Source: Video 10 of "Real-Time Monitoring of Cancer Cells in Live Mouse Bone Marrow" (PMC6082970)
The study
The authors set up two-photon imaging models to follow cancer cells in the bone marrow of live mice (through the skull, or in a transplanted femur). Alongside, they film cancer cells in a dish, alone or together with other cell types, to compare their behaviour.

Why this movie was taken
It is the monoculture condition of the in vitro live imaging; companion movies show the same cells cocultured with NIH/3T3 mouse fibroblasts or with mouse bone marrow cells. The cells are MCF7, a human breast cancer line, made to express red fluorescent protein (RFP) with a lentivirus; red marks the cancer cells. The frames also seem to contain a grey transmitted-light image; the paper does not describe this overlay or the microscope used. Single panel. The printed clock (hh:mm:ss) runs from 00:00:00 to 32:08:00, about 8 min per frame over 242 frames, although the caption says 36 h. Scale bar 100 µm. No drug treatment is mentioned.

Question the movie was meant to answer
How do MCF7-RFP cells grown alone behave over time, in number, arrangement and movement?

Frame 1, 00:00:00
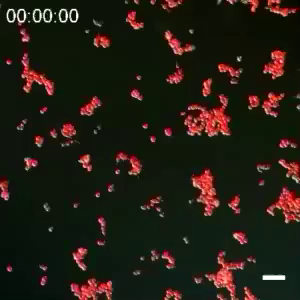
MCF7 cells are a luminal breast cancer line that has kept much of its epithelial character. In other work they hold together through E-cadherin junctions linked to actin, spread on the dish through integrins, grow as cohesive islands and migrate little as single cells. They typically double in a day or two, so 32 hours allows roughly one division per cell. Lentiviral RFP marks the living cancer cells but reports neither adhesion nor cell cycle stage. With no fibroblasts or marrow cells present, the movie asks what these cells do by themselves: whether they divide, scatter or gather.

At the start the cells are already grouped but sparse, leaving most of the dish bare. They sit as singles, pairs, short branching chains and irregular clumps, the largest about 200 µm across, some enclosing cell-free gaps. Individual cells still bulge as separate round beads, roughly 15–20 µm wide, without obvious flat margins. This suggests loosely joined cells that have not yet spread or compacted, probably because they were plated recently; the clumps may be incompletely separated cells or early re-aggregation. A few small bodies show little or no RFP, and could be poorly expressing cells, dying cells or debris; one frame cannot tell.

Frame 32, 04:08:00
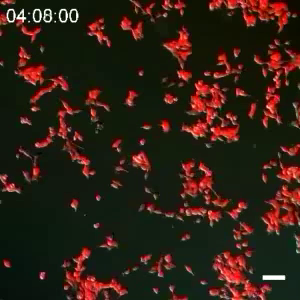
The MCF7 cells are attaching and spreading, and as they grip the dish their loose clumps open up. Within the first 40 minutes some round single cells have become tapered, and by four hours many cells have pointed ends or thin processes. This fits integrin adhesion and actin-driven protrusion, though neither is labelled. The large upper clump stretches into lobes separated by gaps, while the lower one opens into a ring by about two hours, then breaks partly apart with a thin strand still bridging cells. Probably traction on the dish is pulling against cell–cell junctions.

Cells also join: on the left, separate groups link into a long chain. So the population is rearranging, neither simply scattering nor compacting, and is more mobile than the earlier picture of cohesive islands suggested. The larger RFP-covered area probably owes more to flattening and cells entering the field than to division. Some weakly RFP-positive bodies now have processes, so at least these are probably living cells.

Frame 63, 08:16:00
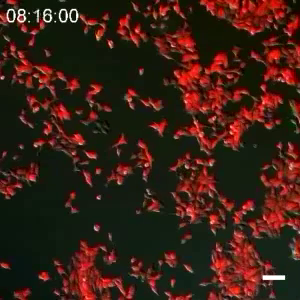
The MCF7 cells are joining into a network as they flatten, because each cell reaches further and meets new neighbours. The upper-right clump merges with the group above it by about 5.5 hours. Around 7 hours it meets the chain to its right, after a lone elongated cell moves into the gap and a tapered cell extends a thin process across. Such contacts probably become cadherin junctions, but no junction marker shows this. The lower ring partly fills in, and the strand of cells beneath it breaks up, some cells apparently joining the clump.

Contacts remain changeable: the long left-hand chain loosens into spaced, tapered cells. At the lower left, crowded cells lie side by side as spindles, less cobblestone-like than typical MCF7. RFP looks weaker in several flattened areas, probably because the cells are thinner.

Division has begun. In the upper-right corner a cell rounds up from about 07:12 and is two by 07:52, and a second on the right margin splits at 07:36. Chromosomes are unlabelled, but rounding, splitting and re-flattening in under an hour is what mitosis looks like. Spreading and inward movement probably still explain most of the added cover. A few isolated round cells barely move, so are probably poorly attached or unhealthy.

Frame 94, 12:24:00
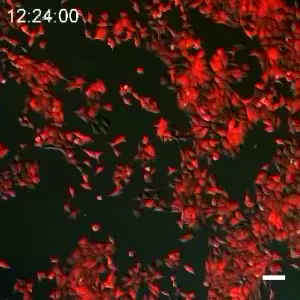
The MCF7 cells are shifting from an open network to cohesive sheets, as spreading cells close the spaces inside their groups. In the upper-right clump, the cells progressively fill most of the gap above its lower arm, while a thin cellular bridge across the remaining opening persists and thickens by 12:24. Below it, the former ring and the two right-hand groups join into a nearly continuous sheet around shrinking bare areas. Cadherin adhesion with cortical tension probably stabilises these contacts, though neither is labelled.

The left-hand chain, which had loosened, gathers into denser islands, and the group at the left margin gains a compact, smooth edge. The lower-left spindles give way to broader, polygonal cells, so their elongated form was probably a passing stage of spreading; this now looks more like typical MCF7. Cells at free edges stay tapered.

Division also adds cells. In a small upper-left group, one cell rounds up, appears as two touching round cells at 09:04, and the pair moves apart over the next hour; another splits by 09:28 in the group above the upper-right clump. A weakly RFP-positive group stays flattened and nearly stationary, unlike its neighbours.

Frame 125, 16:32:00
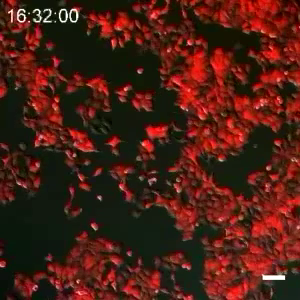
The MCF7 cells keep consolidating into sheets, pulling together while gaining cover only about half as fast as before. In the upper-right clump, the thin bridge becomes a broad band several cells wide, and its lower arm joins the sheet below. The cells beside the large bare area line up into a smoother, curved border that advances only slowly. This fits shared edge tension through cell–cell junctions, though actin and cadherin are unseen.

Small groups compact too: a stretched strand in the centre becomes two tight clusters, left-hand spindles pack into an island, and the lower-left group merges with its right-hand neighbour. One strongly RFP-positive group broadens and shifts away from the sheet, so some islands still move independently. The left-margin group has loosened again, so its compact edge was not lasting.

Division continues inside and beside these groups. At the rim of one central cluster a cell rounds up by 14:32 and is two at 15:04, and the daughters stay in the cluster, so islands grow from within as well as by joining. A tapered cell at the border of the lower-right sheet rounds at 15:52 and splits at 16:16. By contrast, the isolated cell in the upper bare area has stayed nearly round since the start, far too long for mitosis, so it is more likely poorly attached or unhealthy.

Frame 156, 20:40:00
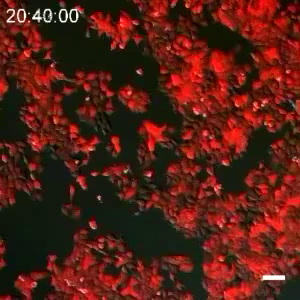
The MCF7 cells are fusing small islands into larger ones while dividing in plain view. In the centre, two separate clusters touch by about 17:52 and merge by 18:40. Over the next two hours they compact into one rounded island, as expected if new cell–cell junctions let cortical tension shorten the free edge. The strongly RFP-positive groups just below also join, by about 17:52, but stay branched with pointed arms, so traction on the dish probably still opposes compaction there. Broad bare areas persist.

The clearest division is a lone spindle-shaped cell below and left of the branched island. It rounds at about 17:52, stays round until 18:24, is two touching round cells at 18:32, and by 20:40 one daughter has reached the central strand. These 40 minutes match the 35 minutes reported from rounding to separation in MCF7 (PMC6274318). Division thus makes cells that link islands. A nearby tapered pair also rounds at 18:00 and forms a row of round cells by 18:40, probably another division, and others split elsewhere in the sheets.

The weakly RFP-positive group stays dim and attached. Several of its cells round briefly between about 17:44 and 19:12, then flatten again, so low reporter expression explains it better than death. The isolated round cell above still has not spread.

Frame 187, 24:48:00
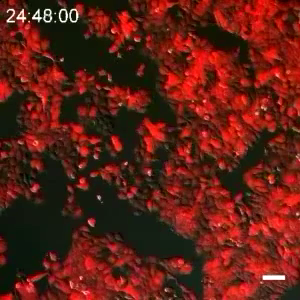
The MCF7 cells are now linking islands by bridges and then thickening them, so the remaining bare channels narrow. By 21:20 a short chain of cells reaches from the left-hand group to the rounded central island. It persists and broadens into a band several cells wide by 24:48, probably as new junctions hold while more cells pull in. On the right, two narrow bare areas each lose over a third of their area, and two groups near the left margin become continuous. The widest open area, lower left, loses only about a tenth. Its edges do advance, at about one or two µm per hour, but have much further to go.

The isolated round cell above stays round until 22:40, then elongates by 23:28 and looks flatter, dimmer and two-lobed by 24:48. It is therefore probably alive and attaching late after all. The weakly RFP-positive cells lose their spindle shape and pack beside brighter neighbours, again consistent with low expression.

Division continues at free edges. A lone tapered cell beside the lower-left opening rounds at 21:04 and splits at 21:20, and its two halves draw apart and taper within about 40 minutes.

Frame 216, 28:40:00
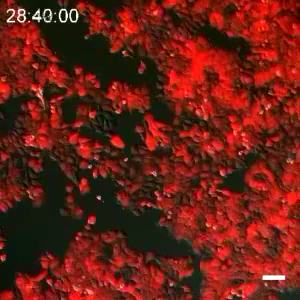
The MCF7 cells are sealing narrow gaps while wide openings shrink steadily but slowly. On the right, the diagonal channel closes from its upper end, leaving a small triangular space, and the upper gap narrows too. The wide lower-left opening also loses about a seventh of its area in these four hours. Its edges creep forward about as fast as those of moderately narrow channels, so a channel probably vanishes first mainly because its two edges have less distance to cover.

On the left, a tapered cell stretches up out of the lower group from about 26:40. By 28:00 it lies toward the weakly RFP-positive cells, and at 28:40 it still closes that side of the gap. Yet a small hole opens nearby, so some contacts still yield to traction.

On the right, strongly RFP-positive cells that had formed an arc close by about 25:36 into a ring around a darker, textured centre, perhaps dim cells enclosed by brighter ones. The isolated two-lobed cell does not separate and keeps its place, growing a pointed tip near 28:24, which still fits late attachment.

Division goes on at the borders: just above the lower-left opening a cell rounds by 28:00 and is two at 28:24, then both halves begin to flatten.

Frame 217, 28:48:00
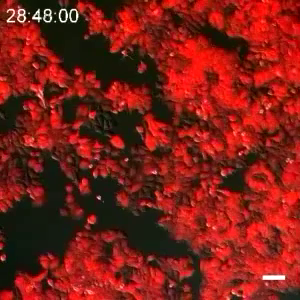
The MCF7 cells hold their arrangement over these eight minutes, which shows how slow remodelling is once groups have joined: the closures and bridges described earlier took tens of minutes to hours. The sheet borders, the small triangular space and the wide lower-left opening are essentially unchanged, and the tapered cell still lies toward the weakly RFP-positive cells. The short string of rounded cells between the left-hand and lower groups stays beaded and has not joined the lower sheet.

RFP rises by about a quarter across most of the sheet at once, with no matching rise in the transmitted image. This is too fast and too widespread for new reporter synthesis and maturation, so it is probably an imaging change rather than growth or altered expression. The isolated two-lobed cell neither separates nor spreads. No new split occurs in this step, but the pair just above the lower-left opening continues to flatten, and a cell beside the weakly RFP-positive group stays round, as it would in mitosis.

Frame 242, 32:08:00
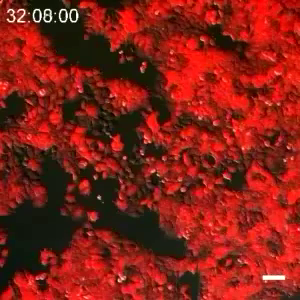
The MCF7 cells end the movie as nearly joined cohesive sheets covering more than four-fifths of the field, because edges keep meeting and cells keep dividing. On the left, cells fill the small hole beside the bright spindle cell by about 30:24, and that cell shortens and rounds; the opened hole was therefore temporary. The weakly RFP-positive cells pack upward against the band leading to the rounded island. At the lower right, the lower group bridges to the main sheet, enclosing a small pocket, while the upper-right and triangular spaces shrink. The wide lower-left opening also loses nearly a fifth of its area.

Division is visible beside the weakly RFP-positive group, where the round cell is two by 29:04 and a neighbour splits at about 30:00. Left of the branched island, a bright body rounds and breaks into three or four round cells at 30:00, which flatten by 31:04. This is probably division, though temporary detachment is possible because the same group had rounded 11.5 hours before.

Joining is not uniform: the branched island loses its lower arms and gaps open nearby. The isolated two-lobed cell rounds up by about 29:12 and becomes compact bright bodies from 31:20. Over two hours round is long for mitosis, so detachment or degeneration is likelier.

Alone, these cells gather, remodel contacts and multiply rather than disperse, but attachment, spreading and inward movement prevent reading cover as cell number.

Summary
MCF7 cells balance grip on the dish against adhesion to one another; the movie shows the resulting shapes and contacts, but labels neither integrins nor cadherins. At 00:00 the cells are round and beaded, in sparse singles, chains and loose clumps. Within 40 minutes some taper, and by about 4 hours many have processes while clumps stretch and open, probably under traction.

By 08:16 flattened cells form a changeable network, some crowded as spindles, and the first clear divisions have occurred. By 12:24 those spindles have become broader and polygonal, and spaces inside groups are closing. From about 16 to 21 hours small islands fuse and some round up, consistent with tension carried through junctions, while cells in and between them divide.

Bridges then thicken into bands (by 24:48) and narrow channels close (by 28:40). The wide lower-left opening shrinks steadily, by roughly half between 16:32 and 32:08. At 32:08 sheets cover more than four-fifths of the field, although a few contacts have loosened and one isolated cell has probably detached or degenerated.

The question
The movie answers most of this. Arrangement is clearest: MCF7 cells alone pass from scattered clumps (00:00) through an open network (08:16) to islands and sheets (20:40, 28:40, 32:08). Movement is also visible: early on, cells and small groups rearrange and change neighbours; later, motion is mostly slow collective joining, with edges advancing about one to two µm per hour and a few cells still reaching across gaps.

Number is answered in kind, not in rate. The cells divide: at least a dozen rounding-and-splitting sequences can be followed from about 07:36 onward, the best (17:52–18:32) taking about 40 minutes, close to the 35 minutes reported for MCF7 (PMC6274318). Chromosomes are unlabelled. A published doubling time of 32.5 hours (PMC5445401) would give about one doubling here. Cover rises about fourfold, from about 21% to 84%, so spreading and movement into the field probably contribute too. RFP brightness cannot stand in for number, because it steps up by about a quarter at 28:48, probably from imaging. In the companion movies the cells start as dense islands with fibroblasts and as few compact clumps among marrow cells, so the conditions also differ in starting density.

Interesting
1. Narrow channels disappear first, yet edges of the wide bare area advance at a broadly similar pace, about one to two µm per hour. Distance may therefore explain most of the difference, without a special pull between facing edges. I am moderately confident; gaps narrower than about 45 µm do fill more completely, as expected with two edges in reach. Measure edge speed against gap width, with and without E-cadherin blockade or myosin inhibition.

2. A weakly RFP-positive group traces back to two small, almost unlabelled bodies at 00:00. It has about five spindle cells by 08:16, several round briefly around 18:00, and the dim patch is larger by 28:40. It may be a clone with low or silenced reporter, so RFP alone could undercount cancer cells. Persistence is clear; common descent is likely but not proven. Add a nuclear label, track lineages and compare integration sites.

3. Strongly RFP-positive cells on the right form a ring with a darker, textured centre, closed by about 25:36 and still present at 32:08. It could be dim cells enclosed by bright ones, a closing hole, or an early lumen; MCF7 form lumens in 3D culture, but only after about three days (PMC4534042). Confidence is low. Use confocal z-stacks with actin, ZO-1 and an apical marker.

